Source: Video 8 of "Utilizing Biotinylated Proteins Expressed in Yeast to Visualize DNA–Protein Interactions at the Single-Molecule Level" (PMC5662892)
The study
The authors biotinylate proteins in budding yeast with the BirA–Avi system, purify them, label them with streptavidin-coated quantum dots (Qdots) and image them with DNA by TIRF microscopy in a flow cell. No cells are filmed.

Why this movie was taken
To image purified yeast origin recognition complex (ORC, biotinylated on Orc1, labelled with Qdot705, 0.5 nM, with ATP) together with DNA. The DNA is probably λ-ARS1 (49,340 bp), lambda DNA with the yeast replication origin ARS1 inserted at about 24.5 kb; the file has no caption, so the substrate (λ-ARS1 rather than λ-ARS1-ARS609) is inferred from movie order. DNA is tethered to the coverslip by one biotinylated end and stretched by buffer flow (100 µl/min), left to right in the paper's scheme. Single merged view: green, DNA stained with SYTOX Orange; red, Qdot705. Unbound protein was flushed out before imaging. Exposure 100 ms and interval 100 ms; no clock is printed. 21 frames. Scale bar 10 µm.

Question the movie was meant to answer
Where are the Qdot signals relative to the DNA molecules, and how do both behave over time under flow?

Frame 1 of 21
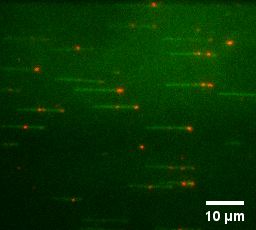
The system is a reconstituted first step of replication initiation. ORC, the six-subunit Orc1–6 complex, binds yeast origins in an ATP-dependent way and, in cells, then works with Cdc6 and Cdt1 to load the MCM helicase. Here only ORC is present, with a Qdot on Orc1 reporting its position. Each DNA is held at one end and pulled out by flow, so distance along it maps roughly to sequence. If this is λ-ARS1, an origin-bound complex should sit near the middle, probably slightly downstream because tension falls toward the free end. The movie tests whether ORC stays on the DNA and moves with it.

The DNAs are already extended parallel to the flow. Several span about 12–13 µm, roughly three quarters of the 16–17 µm contour length of 49 kb B-DNA, and many already carry ORC. Some molecules have a Qdot near mid-length, consistent with ARS1 binding, but many also have one, often brighter, at the presumed free downstream end, and others lie in between. On two DNAs, the left two-Qdot one and the second at upper right, the signal just beyond mid-length is a pair of spots about 1.1 µm apart, so more than one complex can sit there. End signals could reflect nonspecific or end binding, or several complexes gathered on slack DNA. A few Qdots lack visible DNA and are probably stuck to the surface. One frame cannot show binding stability or sliding.

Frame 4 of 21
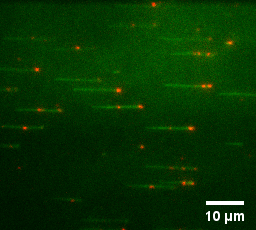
The DNAs are fluctuating like polymers held at one end, and ORC is riding with most of them. Over these roughly 0.3 s, free ends shift by up to about 1 µm while tethered ends barely move, which supports the assumed flow direction. Neighbouring molecules lengthen and shorten independently, and the Qdots without visible DNA stay put, so this is probably thermal motion of the chain rather than a flow change or stage drift.

On the central DNA with two Qdots, the end Qdot swings out, back and out again, ending about 1 µm downstream, and the mid-length one shifts only about 0.4 µm. The mid-length Qdot therefore stays at about 0.55 of the DNA's length, as expected for ORC fixed at one sequence, plausibly ARS1, with no sliding resolved. End Qdots also follow their DNA ends, so they are DNA-bound rather than stuck to glass.

Not every Qdot on a DNA moves. The bright one just past mid-length on the faint DNA toward the upper left, and the inner pair on the second upper-right DNA, hold within about 0.1 µm, as the stuck Qdots do. These may be attached to the surface, perhaps pinning their DNA, so they are weaker evidence for site-specific ORC. I see no clear dissociation, but this interval is too short to measure lifetime.

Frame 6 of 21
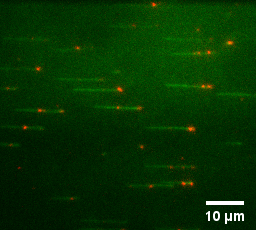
ORC stays on the DNA over these 0.2 s, and the motion is still that of flexible chains held at one end. On the two-Qdot DNA at left, the end Qdot moves about 0.6 µm downstream while the mid-length one barely moves. On the three-Qdot DNA, the end Qdot instead draws back about 0.9 µm and recovers part of it, ending about 0.6 µm short, while its inner neighbours dip back by 0.3–0.4 µm and return. Opposite, end-weighted movements argue against a flow change or directed sliding: the free end carries least tension, so thermal motion displaces it most. Some end Qdots also shift sideways, as expected for slack DNA ends.

One change is worth following. The faint mid-length Qdot on the DNA with a very bright end signal almost vanishes in the fifth frame, while the end signal persists. In the sixth frame its light is back at the same place, faint and spread out but about as strong in total as in the first frame. A single-frame loss that reverses in place fits Qdot blinking or a brief excursion from the evanescent field better than ORC release. Several other Qdots also dimmed without a clear loss.

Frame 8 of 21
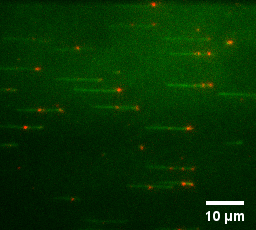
ORC is still holding its sites while the DNA fluctuates. On the DNA with the very bright end signal, the faint Qdot at about half its length becomes a compact spot again in the seventh frame and stays visible in the eighth, where it was before its brief loss. Blinking or an excursion from the evanescent field explains this better than release, because unbound ORC was flushed out and rebinding at the same spot would be unlikely. The end Qdot on the uppermost two-Qdot DNA brightens from a faint signal already there, and the outer part of that DNA brightens with it. The outer chain has therefore probably settled back toward the surface, rather than gaining a new complex.

On the central DNA, the end Qdot swings sideways and draws back about 0.6 µm, while the mid-length one shifts about 0.2 µm and keeps its relative position. On another DNA, two Qdots near the free end separate from about 1.6 to 2.0 µm as both move downstream, then close slightly to about 1.9 µm. The low-tension DNA between them is probably stretching and recoiling, although brief ORC sliding cannot be excluded.

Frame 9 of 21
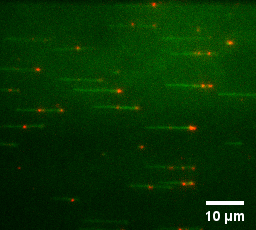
ORC again moves with the DNA rather than along it, and the clearest case is the DNA with the very bright end signal. Over 0.1 s its end Qdot moves about 0.75 µm downstream, and the faint mid-length Qdot shifts about 0.4 µm the same way. The mid-length complex therefore moves about half as far as the end one, so both halves of the chain lengthen and it keeps its relative position. It is visible for another frame near the same place, which strengthens the case for blinking or an excursion rather than release. Its position near mid-length fits ARS1, though it does not prove it.

On the upper right DNA, the end Qdot dims to about half, and the outer DNA beside it also looks fainter. Joint dimming suggests that the free end may have lifted out of the evanescent field, but blinking remains possible. The close pairs near other free ends keep spacings of about 1.9–2.0 µm, so no sliding is resolved.

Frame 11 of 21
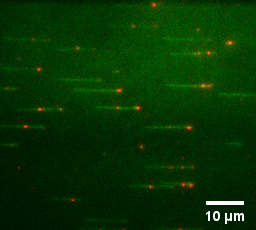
ORC remains on the DNA through another 0.2 s of chain fluctuation. On the DNA with the brightest end signal, the free end recoils about 0.7 µm, nearly undoing its earlier extension, while the mid-length Qdot shifts only about 0.25 µm. That Qdot is still at its old position, so release remains less likely than blinking or an excursion from the evanescent field. The end signal also becomes more compact and falls to about half its brightness, perhaps because one of several Qdots there has blinked.

On the uppermost two-Qdot DNA, both Qdots and the DNA dim together in the tenth frame and then return at nearly the same spacing. The whole chain probably lifted briefly, although surface-stuck Qdots dim slightly too, so weaker excitation may contribute. On the upper right DNA, the end Qdot disappears in the tenth frame while the outer DNA is visible again, so blinking explains that frame better than lifting. A faint end signal is back in the eleventh, arguing against dissociation. In the lower pair, the Qdots shift sideways by about 0.2 and 0.5 µm and keep a spacing near 2 µm. No clear release or sliding is resolved.

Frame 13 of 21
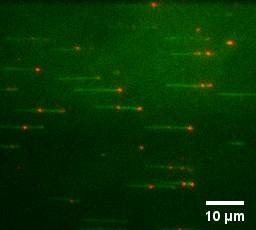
ORC is still riding the moving DNA, and this interval helps separate a moving label from a lost one. On the central two-Qdot DNA, the end Qdot loses its compact spot for one frame and spreads along about 2 µm of the DNA end, then is compact again about 0.5 µm farther downstream. The spread signal keeps roughly 70% of its total brightness, a level this Qdot also showed earlier while compact. The end therefore probably swept along during the 100 ms exposure, perhaps with some blinking, and release is unlikely. The mid-length Qdot moves only about 0.2 µm.

The uppermost two-Qdot DNA behaves differently: both Qdots and the DNA fade together while the nearby surface-stuck Qdot stays bright. This favours the whole chain lifting from the evanescent field over the weaker excitation suggested earlier.

On the three-Qdot DNA, the end Qdot swings sideways by about 0.8 µm with the DNA tip, while its inner neighbours barely move. No lasting loss or sliding is resolved.

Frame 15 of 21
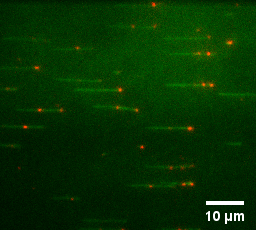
ORC stays on fluctuating DNA, and the uppermost two-Qdot molecule now completes the test set up in the last note. Both its Qdots and its DNA brighten again over 0.2 s, and the Qdots reappear at the same spacing, about 5.7 µm. This supports the chain having lifted from the evanescent field and settled back with both complexes bound.

On the central DNA, the end Qdot recoils about 0.8 µm and swings sideways about 0.4 µm, mostly in the last 0.1 s, while the mid-length one moves only about 0.2 µm. On the three-Qdot DNA, the tip flips to the opposite side by over 1 µm with its Qdot, and the inner two hold position. A close pair near another free end shifts downstream together, keeping a spacing near 2 µm, so sliding remains unresolved.

The mid-length Qdot on the upper left DNA becomes faint and diffuse, losing about 40% of its signal, and its DNA looks dimmer too. That is about its first-frame level, so lifting or blinking is more likely than release.

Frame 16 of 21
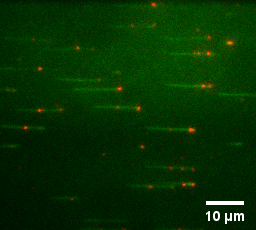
ORC stays bound while the outer DNA segments relax from their last excursions, as expected of thermal motion in a chain held at one end. On the three-Qdot DNA, the tip swings back about 1 µm with its Qdot while the inner two barely move. On the central DNA, the end Qdot moves about 0.5 µm downstream and a similar distance back sideways, undoing much of its recoil, but the mid-length one stays within 0.1 µm. A DNA at the left edge extends about 0.8 µm at its Qdot-bearing end, whereas the brightest end signal advances only about 0.3–0.4 µm, so there is still no common flow surge.

The mid-length spot on the upper left DNA is compact again at its old position, though no brighter in total, making release less likely. On the second DNA at upper right, the inner pair is sharp again after a blurred frame, with the same spacing of about 1.1 µm that it has had from the start. No new complex has bound there. Both spots stay as still as surface-stuck Qdots while the end of that DNA moves, so the molecule may be held to the glass at this point.

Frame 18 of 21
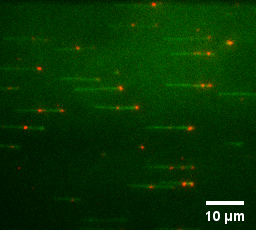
ORC remains bound as the chains fluctuate, and another brief dimming reverses in place. On the DNA with the brightest end signal, the end signal loses nearly half its brightness and the mid-length Qdot becomes faint and spread for one frame, then both partly recover. The free end has meanwhile shifted about 0.3 µm back and 0.4 µm sideways. Several other Qdots dim in that frame, including a surface-stuck one, so weaker excitation or focus may contribute alongside blinking.

On the central DNA, the end signal briefly stretches along the molecule by about 1 µm while keeping most of its total brightness, then becomes compact again, and the mid-length Qdot stays put. Motion within the 100 ms exposure probably smears it, although two complexes on slack DNA could also separate momentarily. On the uppermost two-Qdot DNA, the spacing grows from about 5.6 to 6.1 µm, mostly because the end Qdot moves downstream, consistent with stretching of the outer DNA. The upper left mid-length Qdot is clearer, further weakening the release explanation.

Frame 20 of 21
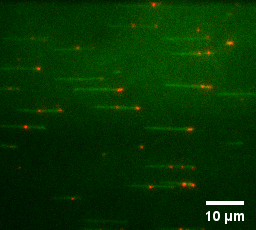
ORC remains bound as the chains fluctuate, and the movement is still greatest near the free ends. In the lower pair, the end Qdot shifts downstream and sideways while its neighbour moves little, widening their spacing from about 2.0 to 2.3 µm. On the left two-Qdot DNA, the end Qdot advances about 0.4 µm and then draws back about 0.8 µm, while the mid-length one moves only about 0.2 µm. Stretching and recoil of slack DNA explain both better than sliding.

The DNA just above the central ones gains about 1 µm at its Qdot-bearing free end, with most of the extension in the first 0.1 s. Its tethered part is too faint to show any matching change, so the gain is best read as outer DNA stretching.

On the second upper-right DNA, the upstream one of the two stationary inner spots fades, probably by blinking, though release is possible. Most Qdots have now persisted for about 1.9 s, which sets only a lower limit on ORC lifetime.

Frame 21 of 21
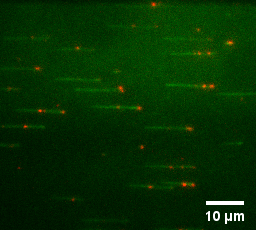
ORC finishes the movie still bound to fluctuating DNA. On the second upper-right DNA, the inner spot that faded in the last note is a compact spot again beside its neighbour, favouring blinking over release. The close pair on the DNA below shifts about 0.4–0.6 µm downstream together, keeping its spacing near 1.8–1.9 µm. On the left two-Qdot DNA, the end Qdot advances about 0.7 µm but the mid-length one only about 0.2 µm, again as expected of outer DNA stretching. The fainter spot about 1.1 µm downstream of that mid-length Qdot is resolved again. It was already there in the first frame, so it marks a second complex rather than new binding.

On the upper right DNA, the end Qdot loses about half its signal and the DNA dims. Lifting or blinking could explain this, but the whole field is also slightly dimmer, and the movie ends before any return.

Over about 2 s, ORC marks mid-length and free-end regions and mostly moves with the DNA, without resolved sliding or clear release. Mid-length binding fits ARS1; the numerous end signals show that origin binding alone does not explain the pattern.

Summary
ORC recognises yeast origins in an ATP-dependent manner and, in cells, helps load the MCM helicase. Here ORC alone, reported by a Qdot on Orc1, is already bound when filming starts (0 s). Several DNAs, held at one end and extended by flow, span about 12–13 µm. They carry Qdots near mid-length, at the free downstream end and at points between. Through 2.0 s, free ends shift by up to about 1 µm between frames, while mid-length Qdots usually move 0.1–0.4 µm. Neighbouring chains move independently, as expected of thermal motion in DNA whose tension falls toward the free end. Brief losses reverse in place: a mid-length Qdot nearly disappears at 0.4 s and is faintly back by 0.5 s, and an end Qdot on the upper right DNA goes dark at 0.9 s with its DNA still visible, then reappears. At 1.1 s the central end Qdot spreads along about 2 µm of DNA but keeps most of its signal, so it was probably smeared by motion. The uppermost two-Qdot molecule dims with its DNA by 1.2 s and recovers by 1.4 s at the same spacing, suggesting that the chain lifted from the evanescent field. No sliding or definite release was resolved.

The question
The movie answers this partly. Location is clear for the visible molecules: ORC lies near mid-length (about 0.5–0.6 of visible length), often at the free end and sometimes between (frames 1, 8, 16, 21). A few Qdots lack visible DNA and stay fixed, so they are probably surface-stuck. Co-movement is also clear for most: end Qdots follow swinging tips, while mid-length Qdots keep their relative positions (frames 4, 9, 13–16). Three Qdots lying on DNA just past mid-length, one toward the upper left and a pair at upper right, are as still as the stuck ones, so they may be held by the surface and should not be counted as origin binding. Mid-length binding fits ARS1, but the inferred substrate, uneven stretching and lack of an orientation marker or ARS1-free control prevent proof. Two seconds gives only a lower limit on binding lifetime.

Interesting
First, end signals are common and often brighter than mid-length ones. ORC may bind the DNA end, or several complexes may gather on nearby slack DNA. The enrichment is fairly clear, its cause uncertain. Reversing the tethered end, capping the free end and counting fluorophores on dye-labelled ORC would help.

Second, several DNAs carry ORC at about 0.75–0.85 of their length, some about 2 µm from an end Qdot. These could be ARS-like or AT-rich lambda sequences, or random binding. Confidence is low with so few molecules. Mapping many oriented DNAs, with and without mutated ARS1, would test this.

Third, the absence of sliding or release is weak evidence for fixed binding. In other work, the mobile class of yeast ORC diffuses at about 0.15–1 kbp²/s [PMC10593741; PMC7998030]. At this extension that is only about 0.2–0.5 µm over 2 s, close to the chain's own fluctuations. ORC bound away from origins was reported to leave within seconds, and origin-bound ORC to stay far longer [PMC7998030], so 2 s cannot separate the two here. Minutes-long imaging with higher salt, competitor DNA or no ATP could compare mobility and lifetime by position.

